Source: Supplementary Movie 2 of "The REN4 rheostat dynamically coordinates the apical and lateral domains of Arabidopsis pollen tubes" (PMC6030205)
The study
Pollen tubes grow at their tip. The authors study how the apical (tip) and lateral (side) domains of the plasma membrane are organised during growth, through the small GTPase ROP1, a known regulator of tip growth, and REN4, a WD40-repeat protein. They use mutants, protein interaction tests, live imaging and modelling.

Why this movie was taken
To follow active ROP1 and REN4 together in one growing tube. An Arabidopsis pollen tube of a transgenic line expressing both markers, grown semi-in vitro, was filmed by spinning disk confocal. Three panels show the same tube: left, CRIB4-GFP (green, reports active ROP1); middle, REN4-RFP (red, REN4 protein); right, merge, where overlap looks yellow to orange. The tip points up. The paper calls the region between tip and sides the collar or shoulder. The printed clock (min:sec) runs from 00:00 to 04:19; the paper gives 260 frames over 260 s, about 1 s apart. The file contains many repeated frames. Scale bar 5 µm.

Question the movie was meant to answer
Where are active ROP1 and REN4 in the tube over time, and how do their distributions relate to each other and to the tube's growth and direction?

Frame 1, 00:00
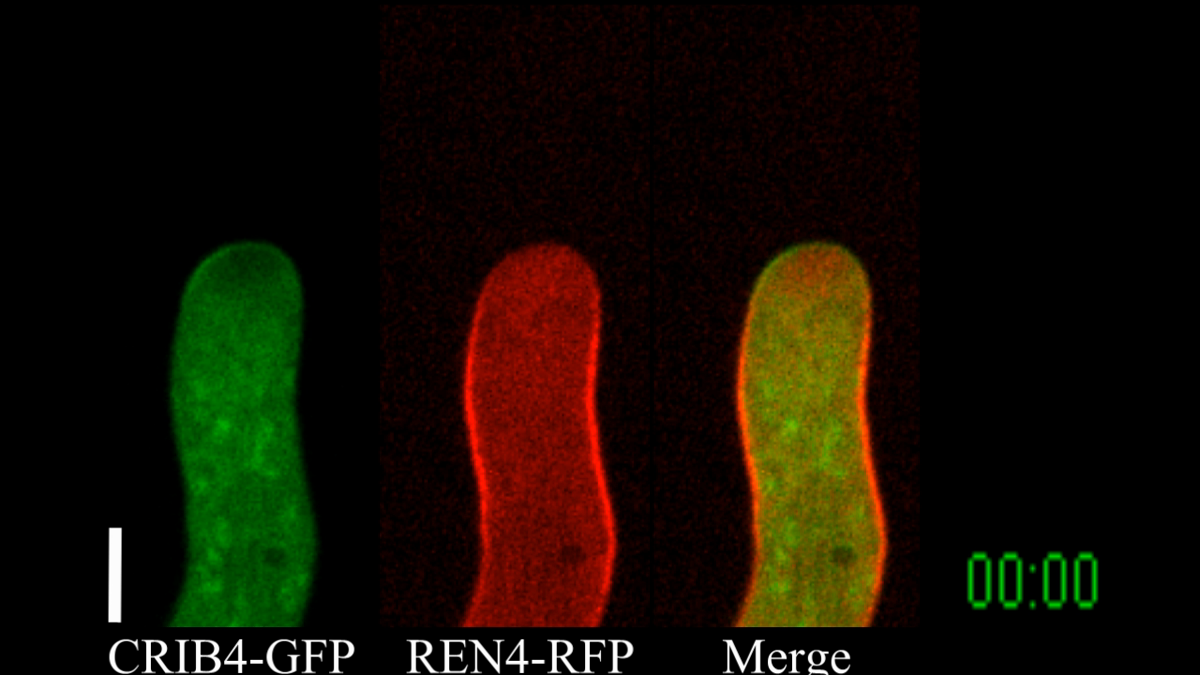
A pollen tube is a single cell that elongates by adding membrane and wall at its tip, while the flanks behind stop expanding and hold the tube's width. From other work, active, GTP-bound ROP1 at the apical membrane directs actin dynamics, calcium entry and exocytosis; positive feedback amplifies it, and inactivation and endocytosis keep it from spreading. CRIB4-GFP binds active ROP1, so its enrichment at the membrane, rather than its cytoplasmic pool, is the readout. Filming it with REN4-RFP tests whether REN4 occupies membrane that ROP1 leaves, and whether the boundary shifts with growth or turning.

The cell is already polarised. CRIB4 forms a thin, weak rim around the apical dome, suggesting modest ROP1 activity, while REN4 strongly lines the lateral membrane, fades through the shoulder and shows no clear rim at the apex. REN4 reaches closer to the tip on the concave flank, so the boundary is slightly lopsided. The apical cytoplasm is relatively rich in REN4 and poor in CRIB4; this REN4 may be partly on the vesicles that typically crowd there, but the frame cannot resolve them. The wavy shank probably records earlier turns; one frame cannot show whether the tube is growing now.

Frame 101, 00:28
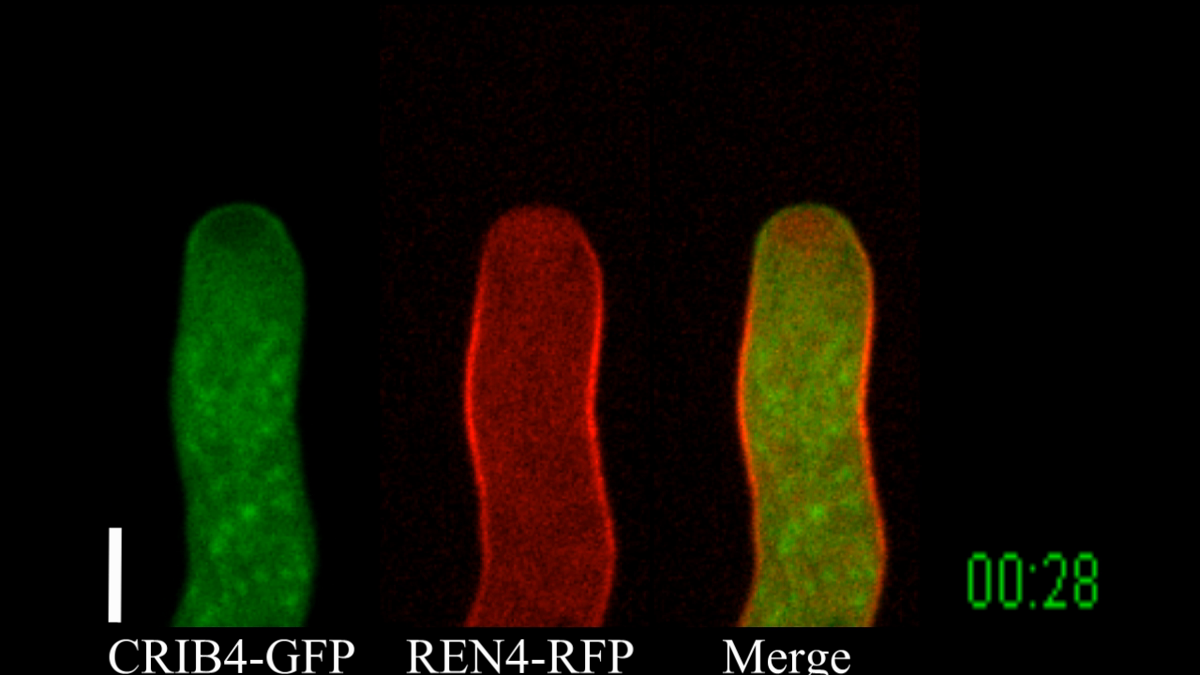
The tube is growing: its apex advances about 2.5 µm in 28 s, a little over 5 µm/min once a 0.4 µm jump of the whole tube at 00:18 is allowed for. The bends in the shank keep their shape and spacing, so expansion is confined to the tip. The dome narrows and veers slightly away from the flank that was concave, leaving a sloping shoulder on that side. This is the flank where REN4 already reached farther forward. The match fits unequal lateral restraint steering growth, but one small turn cannot establish cause.

CRIB4 still rims the advancing dome, with flicker but no clear lasting rise, so active ROP1 moves with the apex. REN4 now lines membrane beside former shoulder positions and keeps pace behind the tip, probably by recruitment or delivery to maturing membrane; the images cannot distinguish these. The apical cytoplasm remains CRIB4-poor and relatively REN4-rich, now in a more compact zone. Farther back, CRIB4-bright patches rearrange and the dark body disappears from this plane, consistent with cytoplasmic streaming.

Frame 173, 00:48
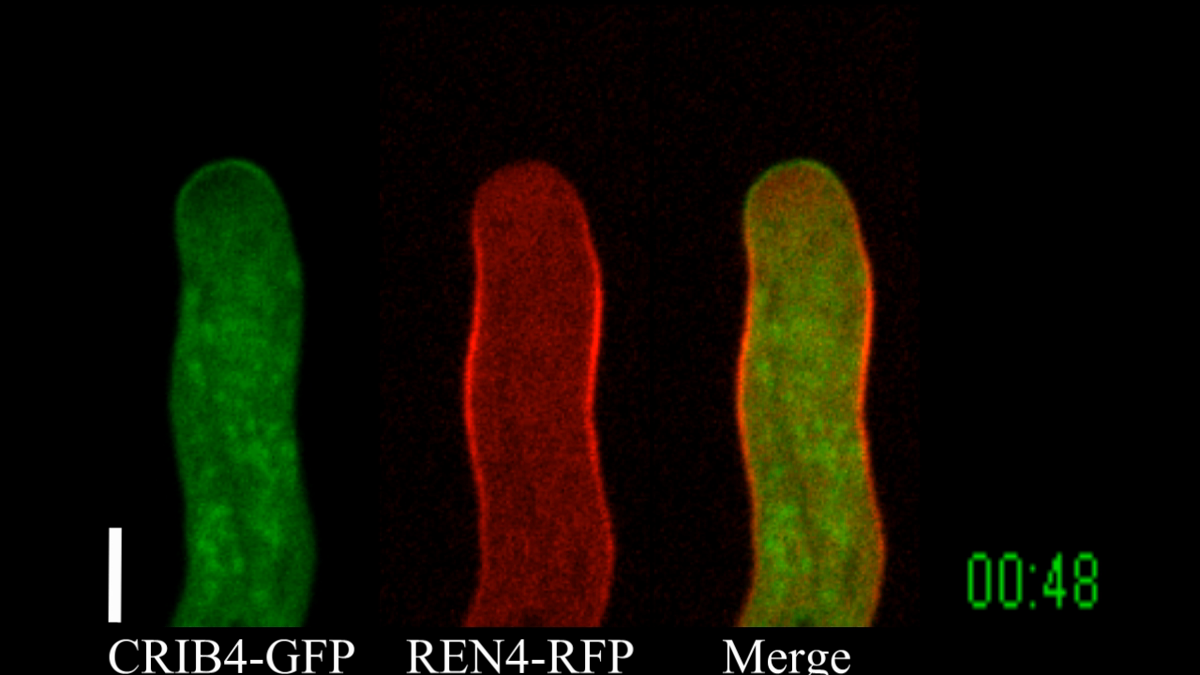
The tube is now extending at its fastest, and its REN4 lining almost keeps up. The apex advances about 2.4 µm in 20 s, with a peak above 8 µm/min in the first 10 s that eases to about 6 µm/min, against roughly 5 before. The stretch of apex and shoulder without a clear REN4 line lengthens only by about 0.5–1 µm at most, to around 5 µm from the apex on both sides. REN4 therefore enters most of the membrane that moves into the flanks within seconds. The small lag fits recruitment or delivery that trails fast expansion slightly; weaker recruitment is also possible.

CRIB4 still rims the dome, somewhat more clearly at the end, and extends over the shoulder on the side toward which the tube is turning. That shoulder swells outward and leaves a shallow concavity behind it, while the REN4-lined opposite flank becomes convex. The turn thus continues toward the CRIB4-marked side, as expected if active ROP1 biases exocytosis there. The rim flickers too much to show whether ROP1 activity rose before growth accelerated.

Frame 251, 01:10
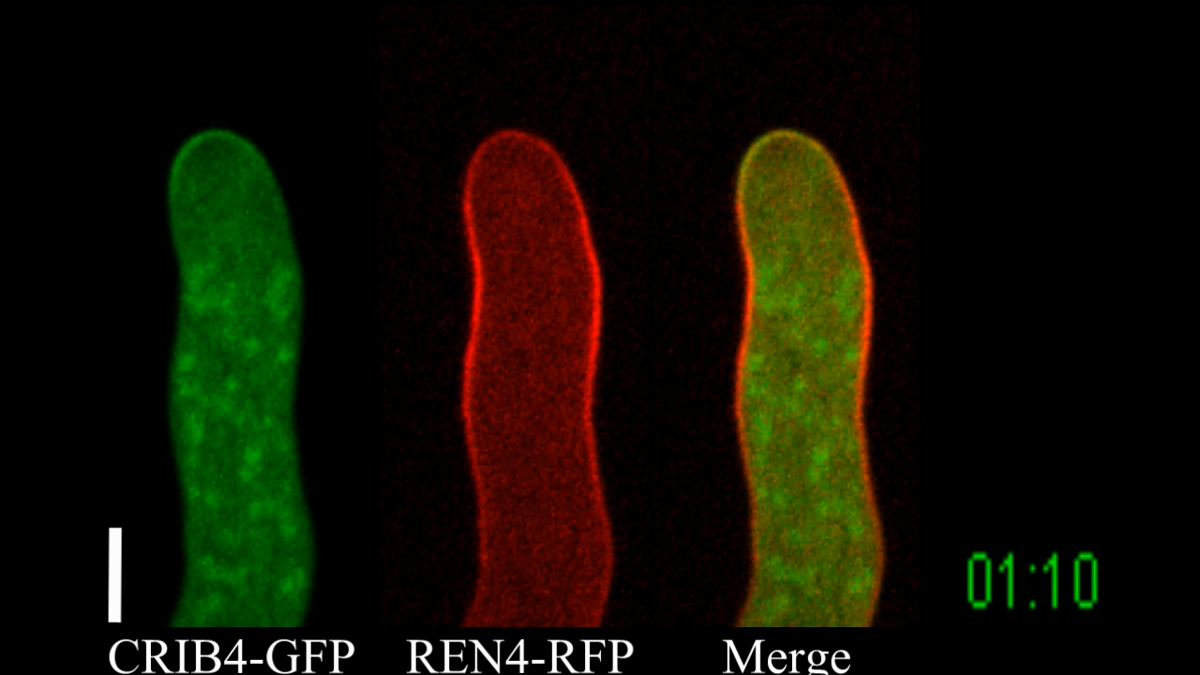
REN4 is no longer confined behind the tip, and apical ROP1 activity starts to come in pulses. As growth eases to about 5 µm/min, the REN4 line climbs the shoulders, flickers forward at 01:04, then within the last 3 s closes into a continuous rim over the apex. CRIB4 brightens at the apex at about 00:52, 01:03 and 01:10 and nearly vanishes there between the last two. At 01:04 and 01:10 REN4 rises together with it, so REN4 does not occupy only membrane that ROP1 has left; both are probably recruited in the same phase.

The CRIB4-poor, REN4-rich zone under the dome swings the other way: it is strong at 01:06 and fades as each pulse lights the rim. Part of the REN4 pool has probably moved onto the membrane, by recruitment or exocytosis. The flank lining stays sharp meanwhile, so a focus shift is an unlikely cause. Growth slowed before the rim closed, so slower expansion may let REN4 reach the tip; REN4 could also begin restraining ROP1.

The apex still veers toward the same side, deepening the concavity behind that shoulder.

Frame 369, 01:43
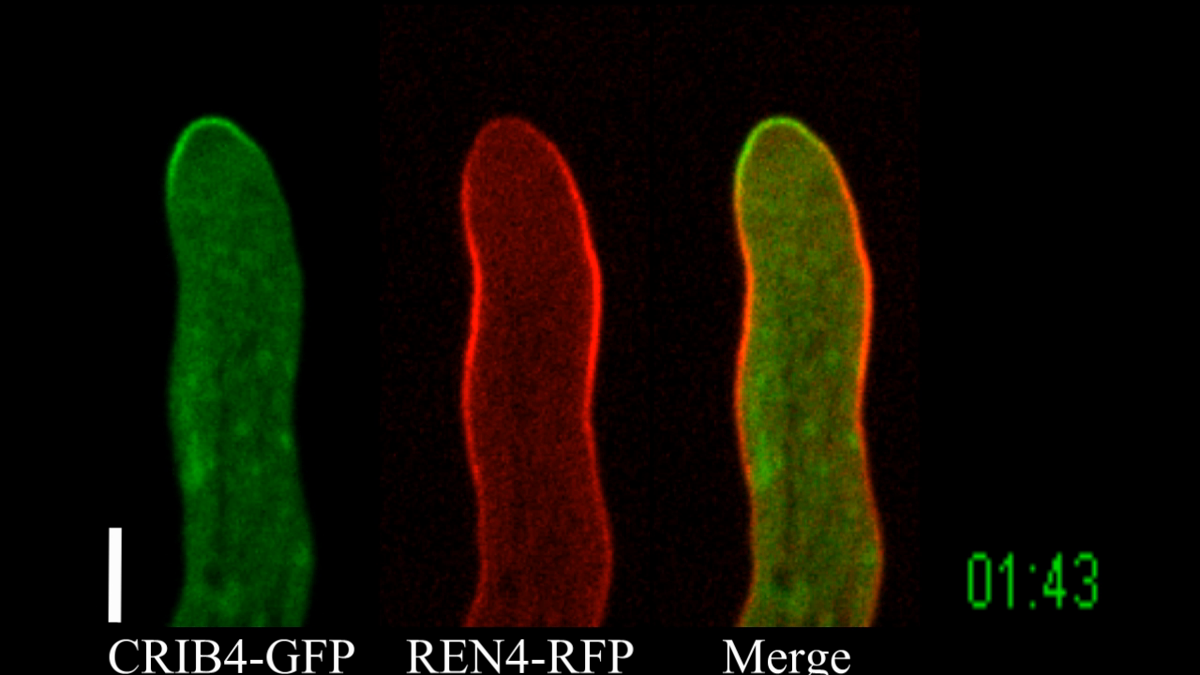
Growth nearly stalls while active ROP1 and REN4 pulse together at the tip. The apex gains about 0.7 µm in 33 s, nearly all before 01:25, then barely moves. CRIB4 flares over the apex near 01:18, 01:26, 01:35 and again at 01:43, every 7–9 s, and each flare then reaches the shoulders as the apex dims, about 3 s later. The flares strengthen while expansion stops, and by 01:30 the shoulder on the side of the turn stays lit between them. Active ROP1 is therefore not proportional to growth rate. Reduced dilution by new membrane could let it accumulate; positive feedback followed by delayed inactivation would make it pulse. In other work, growth-arrested Arabidopsis tubes show calcium spikes about every 17 s that steadily growing tubes lack (PMC5853864), so a calcium-linked oscillator is possible.

REN4 forms an apical rim with each flare, then leaves within about 3 s, so its overlap with CRIB4 is real but rhythmic. With so little expansion, dilution cannot explain the loss; REN4 probably detaches or is internalised. The CRIB4-poor zone under the dome returns about 3–4 s after each flare, consistent with exchange between cytoplasm and membrane. The opposite flank stays brightly REN4-lined throughout.

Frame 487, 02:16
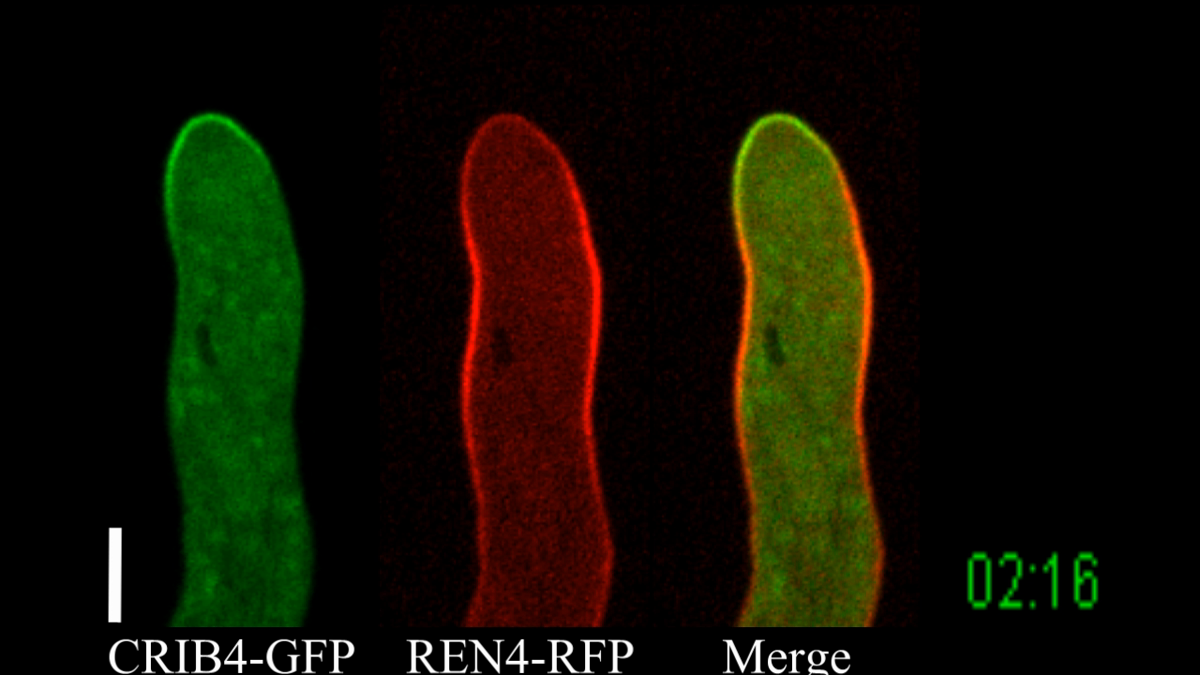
The tube stays almost stalled, yet its tip keeps running a regular cycle of ROP1 activity. The apex gains only about 0.2 µm in 33 s, while CRIB4 flares over it near 01:44, 01:53 and 02:05 and is rising again at 02:16, so the interval has lengthened to about 9–12 s. Each flare begins at the apex and peaks about 4 s later on the shoulder opposite the turn, at 01:48, 01:59 and 02:10, as the apex dims. This outward spread could be lateral diffusion of active ROP1 with positive feedback, followed by inactivation or endocytosis that starts at the apex. No growth burst follows, so active ROP1 alone is not sufficient for fast extension; wall yielding, turgor or vesicle fusion may be limiting.

REN4 remains bright on the flanks and visits the apex faintly with each flare, leaving at about the time CRIB4 does. In other work REN4 interacts with active ROP1 and helps remove it by clathrin-mediated endocytosis (PMC7582345), so joint arrival and loss fits a delayed negative feedback, but the film does not show internalisation. The CRIB4-poor apical zone follows each flare by about 4 s, clear at 02:10 and filled by 02:16. A body excluding both markers enters this plane, so the cytoplasm is still moving.

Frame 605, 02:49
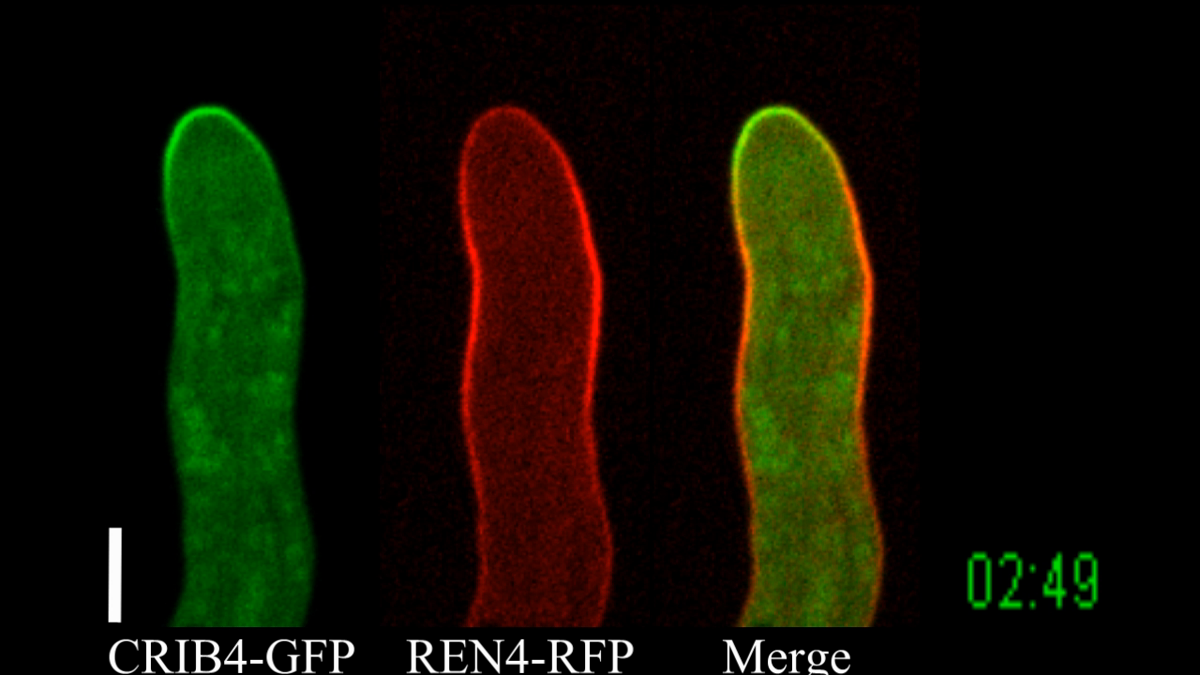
The tube creeps rather than restarts, and the ROP1 cycle continues. The apex gains only about 0.4 µm in 33 s (near 0.8 µm/min), mostly after 02:26, and the dome keeps its shape. CRIB4 flares at the apex near 02:17, 02:28 and 02:38, about every 10–11 s. A fourth flare starts around 02:45 and by 02:49 is the brightest yet, covering the apex and the shoulder on the turning side. That restores some asymmetry, but within a cycle this regular a single stronger flare is not yet a sustained rise.

REN4 stays strong on the flanks and lines the apex faintly with each flare, weakening around 02:21, 02:33 and 02:43. The two proteins rise together rather than replacing one another. As a flare passes its peak, the apex dims first, the shoulders a few seconds later, and the cytoplasm under the dome is at its most CRIB4-poor about 3–4 s after the peak before it refills. The flank lining hardly changes through these cycles and the regions shift in sequence, so focus is an unlikely cause; membrane recruitment and removal on a shared rhythm is more likely. Dark bodies and CRIB4-bright patches still shift through the shank, so streaming continues.

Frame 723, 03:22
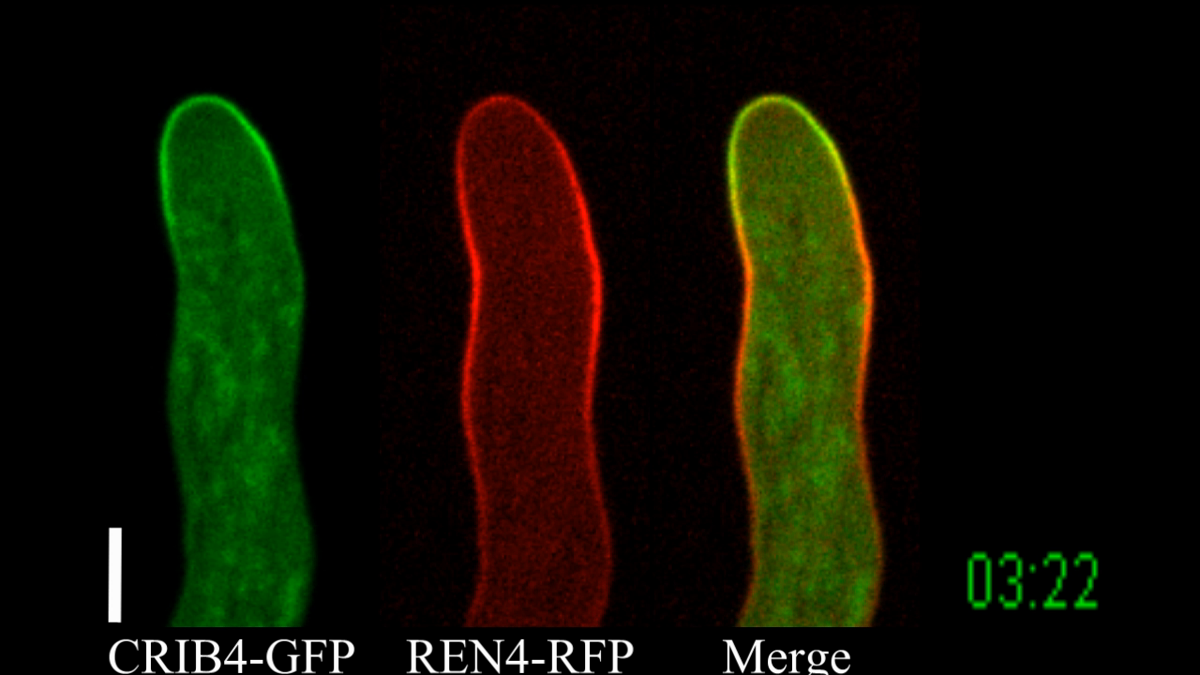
The tube keeps creeping, adding about 0.6 µm in 33 s (near 1 µm/min), while the ROP1 cycle reaches its largest swings. CRIB4 holds a strong cap until about 02:56, drops to about half over the apex by 03:01, flares again at 03:07 and, after a dip at 03:14, at 03:20, so the interval is now about 12–15 s. Each flare ends by leaving the apex while both shoulders stay lit a little longer; at 03:22 the shoulder opposite the turn is brightest. No redirection has followed yet.

REN4 now joins each flare strongly: near 02:52, 03:06 and 03:20 it forms a clear continuous rim over the apex, almost as bright as on the shoulders, and then falls back within about 5 s. Its full overlap with active ROP1 argues against simple exclusion. REN4 is at or slightly ahead of the CRIB4 peak, and the two leave the apex together, as expected if REN4 is recruited with active ROP1 and helps to remove it; the order alone does not prove this.

The cytoplasm beneath the dome is most depleted of CRIB4 about 3–4 s after each peak, at 02:57, 03:11 and 03:23, and refills as the rim weakens. This is the same phase lag as in earlier cycles and suggests sensor exchange between membrane and cytoplasm.

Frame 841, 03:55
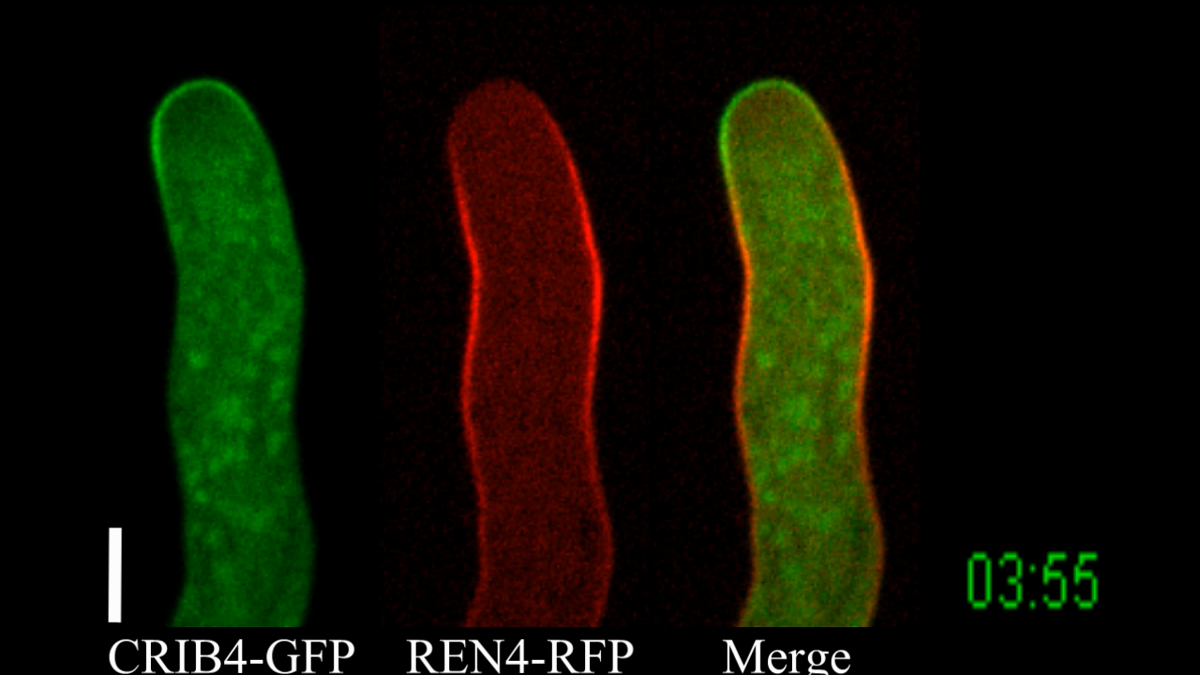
The tip cycle speeds up and shrinks, REN4 leaves the apex, and the tube begins to pick up speed. The apex gains about 0.8 µm in 33 s, at 1.2–1.4 µm/min until near 03:50 and roughly 2 µm/min in the last few seconds. CRIB4 flares come at about 03:32, 03:40, 03:46 and 03:52, so the interval falls from 12 s to 6 s, and each is smaller than those before 03:22. Meanwhile active ROP1 shifts: the shoulder opposite the turn fades steadily, while the turning-side shoulder brightens after 03:48 into a one-sided cap with the apex. The dome advances and bulges that way, consistent with ROP1-guided exocytosis.

REN4 still rims the apex with the flares at 03:31 and 03:40, weakly at 03:46, and no longer by 03:50; it also clears from the CRIB4-marked shoulder while staying bright on the flanks. The clearing is mostly complete before the faster growth, so dilution by new membrane is unlikely to have caused it; REN4 probably detaches or is internalised, or is no longer recruited. The earlier loss makes release of a restraint possible, but one sequence cannot show cause. The REN4-relative-rich, CRIB4-poor zone returns beneath the dome by 03:49, perhaps as vesicles gather, as in the earlier growing state.

